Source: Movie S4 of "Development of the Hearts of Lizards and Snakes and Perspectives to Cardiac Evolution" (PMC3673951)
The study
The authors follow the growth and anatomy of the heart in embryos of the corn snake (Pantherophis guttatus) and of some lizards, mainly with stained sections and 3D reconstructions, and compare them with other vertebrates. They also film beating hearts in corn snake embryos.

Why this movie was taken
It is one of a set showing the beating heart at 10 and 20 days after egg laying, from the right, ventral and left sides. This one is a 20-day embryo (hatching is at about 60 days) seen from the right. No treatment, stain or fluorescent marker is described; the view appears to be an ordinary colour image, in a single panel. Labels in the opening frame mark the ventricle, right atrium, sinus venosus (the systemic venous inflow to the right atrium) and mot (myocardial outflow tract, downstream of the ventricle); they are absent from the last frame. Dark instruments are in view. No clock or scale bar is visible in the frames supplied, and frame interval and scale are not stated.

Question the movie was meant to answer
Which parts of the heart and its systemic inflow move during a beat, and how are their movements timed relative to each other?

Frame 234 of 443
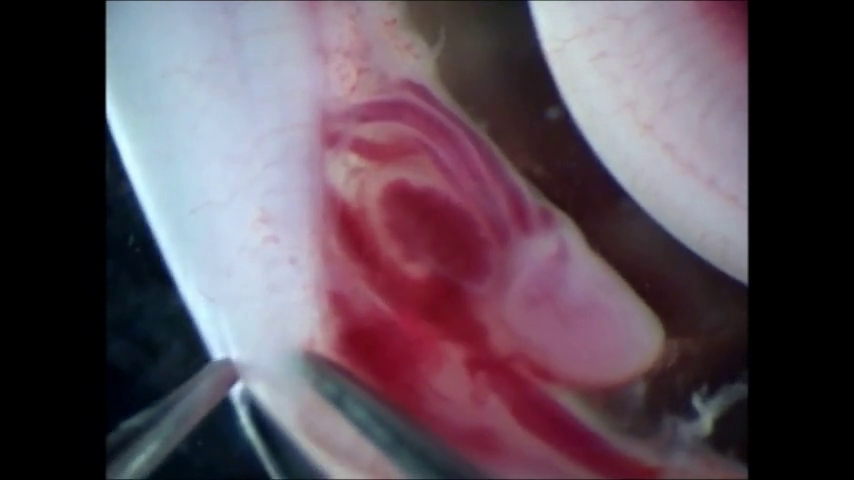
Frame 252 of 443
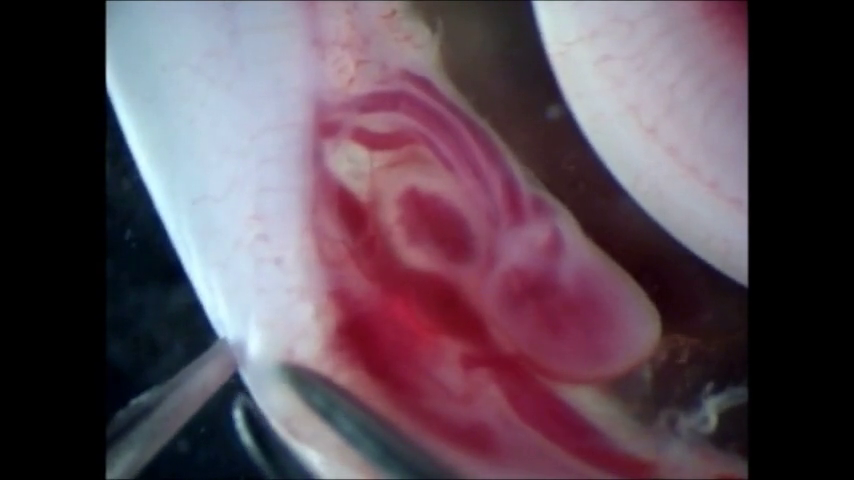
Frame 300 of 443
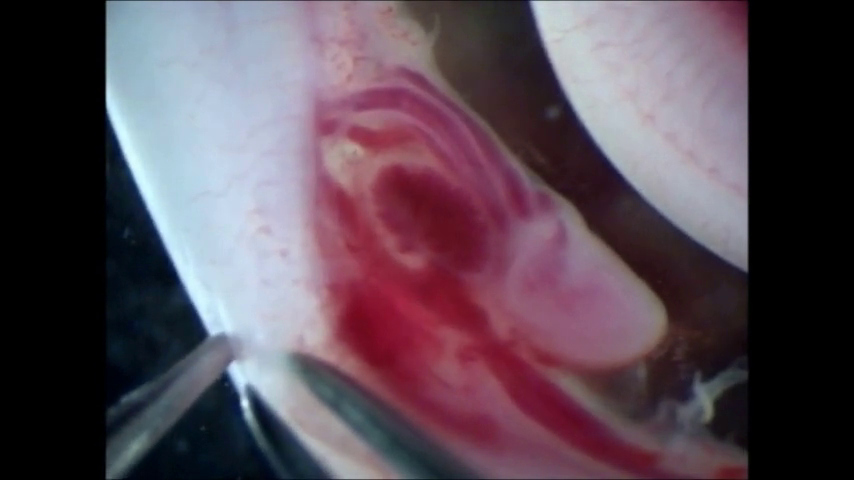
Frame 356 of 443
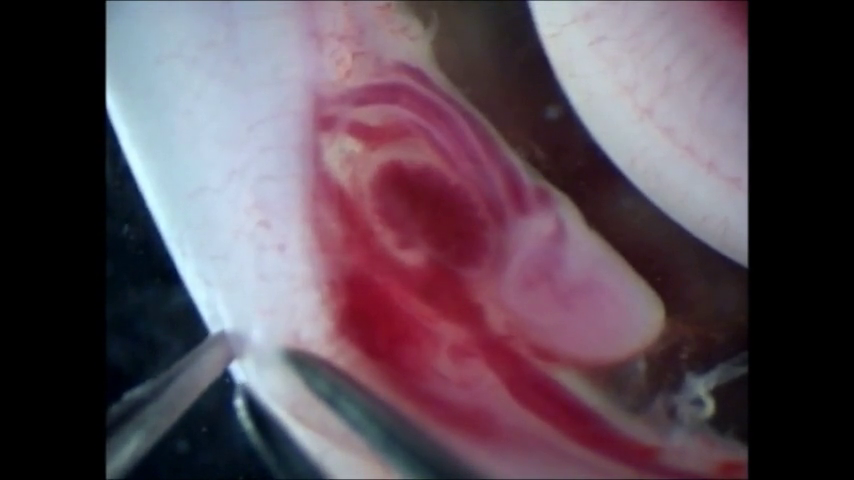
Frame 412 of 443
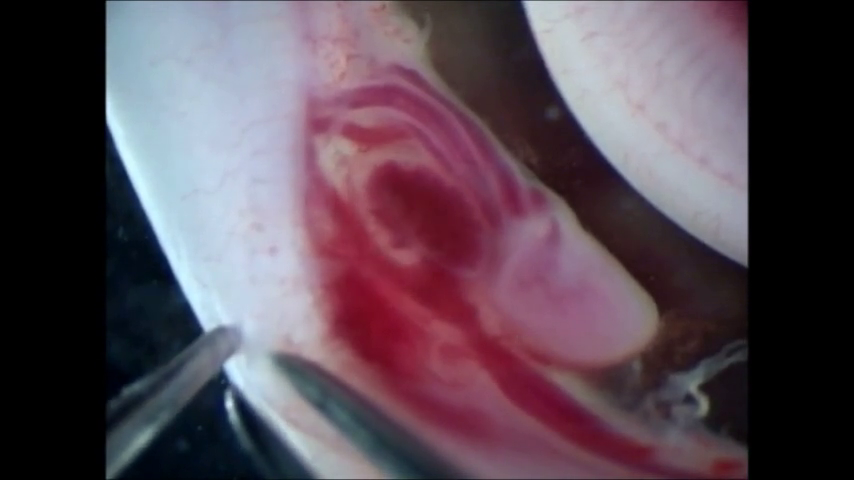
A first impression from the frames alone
The sinus venosus narrows as the atrium swells, then refills while the atrium is still full. In four consecutive beats the sinus band narrows and pales as the atrium expands abruptly (from about frames 233, 291, 350 and 409). It begins to darken again about 5 frames before the atrium shrinks. If the swollen atrium were only squeezing its neighbour, the sinus should recover when the atrium empties, not before. The order therefore favours active sinus contraction and relaxation one step ahead of the atrium, already present about a third of the way through incubation. Sinus contraction is known in adult reptiles; its clear mechanical lead in a snake embryo is the notable part. Tissue depth and overlap are not measured, so partial compression remains possible.

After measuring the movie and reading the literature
Snake embryo's inflow chamber beats before the atrium
In one 20-day corn snake embryo the vein chamber feeding the heart squeezes as the right atrium fills and begins to refill just before the atrium squeezes in turn, a sinus-then-atrium order that the source paper already reports from these movies.

A snake heart has a muscular inflow chamber, the sinus venosus, upstream of the right atrium. The first reader saw it narrow as the atrium swells and start to refill before the atrium empties, and argued that it contracts rather than being squashed.

What speaks against that comes first. Sinus paling does not precede atrial swelling: the atrium is slightly earlier in 24 of 24 comparisons. Most recovery in the upper and middle sinus waits for atrial emptying; half-refill comes earlier only in the lower limb (7 of 8). Band width recovers early at one threshold but hardly at another. Some displacement by the atrium is therefore likely, and the pale atrial wall visibly shifts over the upper sinus.

The observation nevertheless holds. With duplicate frames removed and the rest registered, the sinus starts to refill before the atrium starts to empty in 23 of 24 comparisons from four beats, by about 3-5 frames in the lower and upper limbs. The edge of the lower limb farthest from the atrium moves 5-8 pixels toward the atrium in four of four beats, the direction expected of a contracting tube, although a grey-level edge can shift with paling.

Other movies agree in part. In S6 the left sinus horn narrows 11-12 frames and recovers 4-5 frames before the left atrium empties, five of five beats. In S5 narrowing leads left atrial emptying by 9-11 frames, but refill is unresolved. In day-10 S1 the sinus narrows 3-7 frames before atrial emptying, but its refill lead is under 2 frames and absent in 2 of 8 comparisons. S3 was only viewed; S2 was not opened.

Seen: paling, edge motion and their order, one view per movie. Inferred: muscle contraction. Voltage, calcium and pressure were not recorded.

The authors already draw this conclusion. They state that the movies show sequential contraction of sinus, atria and ventricle and that the caval veins contract before the atria, and in Movie S3 they label the 'Initial contraction' at the sinus. Later work measured the sinuatrial delay and a 'sinal kick' in python and reported contracting sinus horns from their first appearance in Anolis embryos; a review treats sinus-before-atrium contraction as established.

So the reading is probably right in its main point and is what the movie was published to show. The only additions are frame timings and an edge displacement from four beats, without a verified clock or scale. Score low.

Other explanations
Passive compression by the swelling atrium, as sole cause: about 4%. For: atrial swelling slightly precedes sinus paling in 24 of 24 comparisons; atrial wall shifts about 15-20 px over the upper sinus; half-refill waits for atrial emptying in the upper and middle regions; near edge of the lower limb also shifts away from the atrium. Against: refill start, far edge moving inward 4 of 4, left horn in S6 5 of 5. As a partial contributor: likely.

Passive emptying by atrial suction: about 2%. For: same onset order. Against: authors' evidence of contractile sinus muscle and inflow pressure data in adult python. Pressure is not measured in this movie, so the movie alone does not exclude it.

Image artefact (drift, focus, repeats): about 1%. For: drift up to about 18 px, repeated frames. Against: both corrected; control body region shows only slow changes of a few grey levels; sinus and atrium change in opposite directions; repeats in S6, where registration shifts are at most about 10 px.

Forceps or body-wall motion: about 1%. Against: instruments look still from about frame 207 to 425 and the signal is periodic and locked to the beat.

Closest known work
Nearest: PMC3673951 (source, opened): same movie, same sinus-before-atrium conclusion. Left over: frame timings, start of sinus refill relative to atrial emptying, edge displacement.
PMC5532247 (Jensen 2017, opened): Anolis and Python; sinuatrial delay similar to the atrioventricular delay; in adult anaesthetized Python sinus pressure rises before the atrium's main rise, a 'sinal kick' aiding filling; Anolis embryo sinus horns contract from first appearance, with video. Same mechanism by electrical and pressure recording; differs in species and in not timing wall motion in corn snake embryos.
PMC6481585 (opened): review; reptile sinus contracts before the atria and assists right atrial filling, citing Keith and Flack 1907.

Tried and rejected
Onset order as proof of a sinus lead: came out slightly the other way. Half-refill as a general test: holds only in the lower limb. Total width as proof: threshold dependent. Fixed upper and middle regions: contaminated by the moving atrial wall. Caudal vein region: small drifting signal. S5 refill: too drifty. S1 after about frame 290: registration jumps, so only frames 153-291 were timed. S3: viewed, not measured. Two scripts failed (index, memory) and were redone.

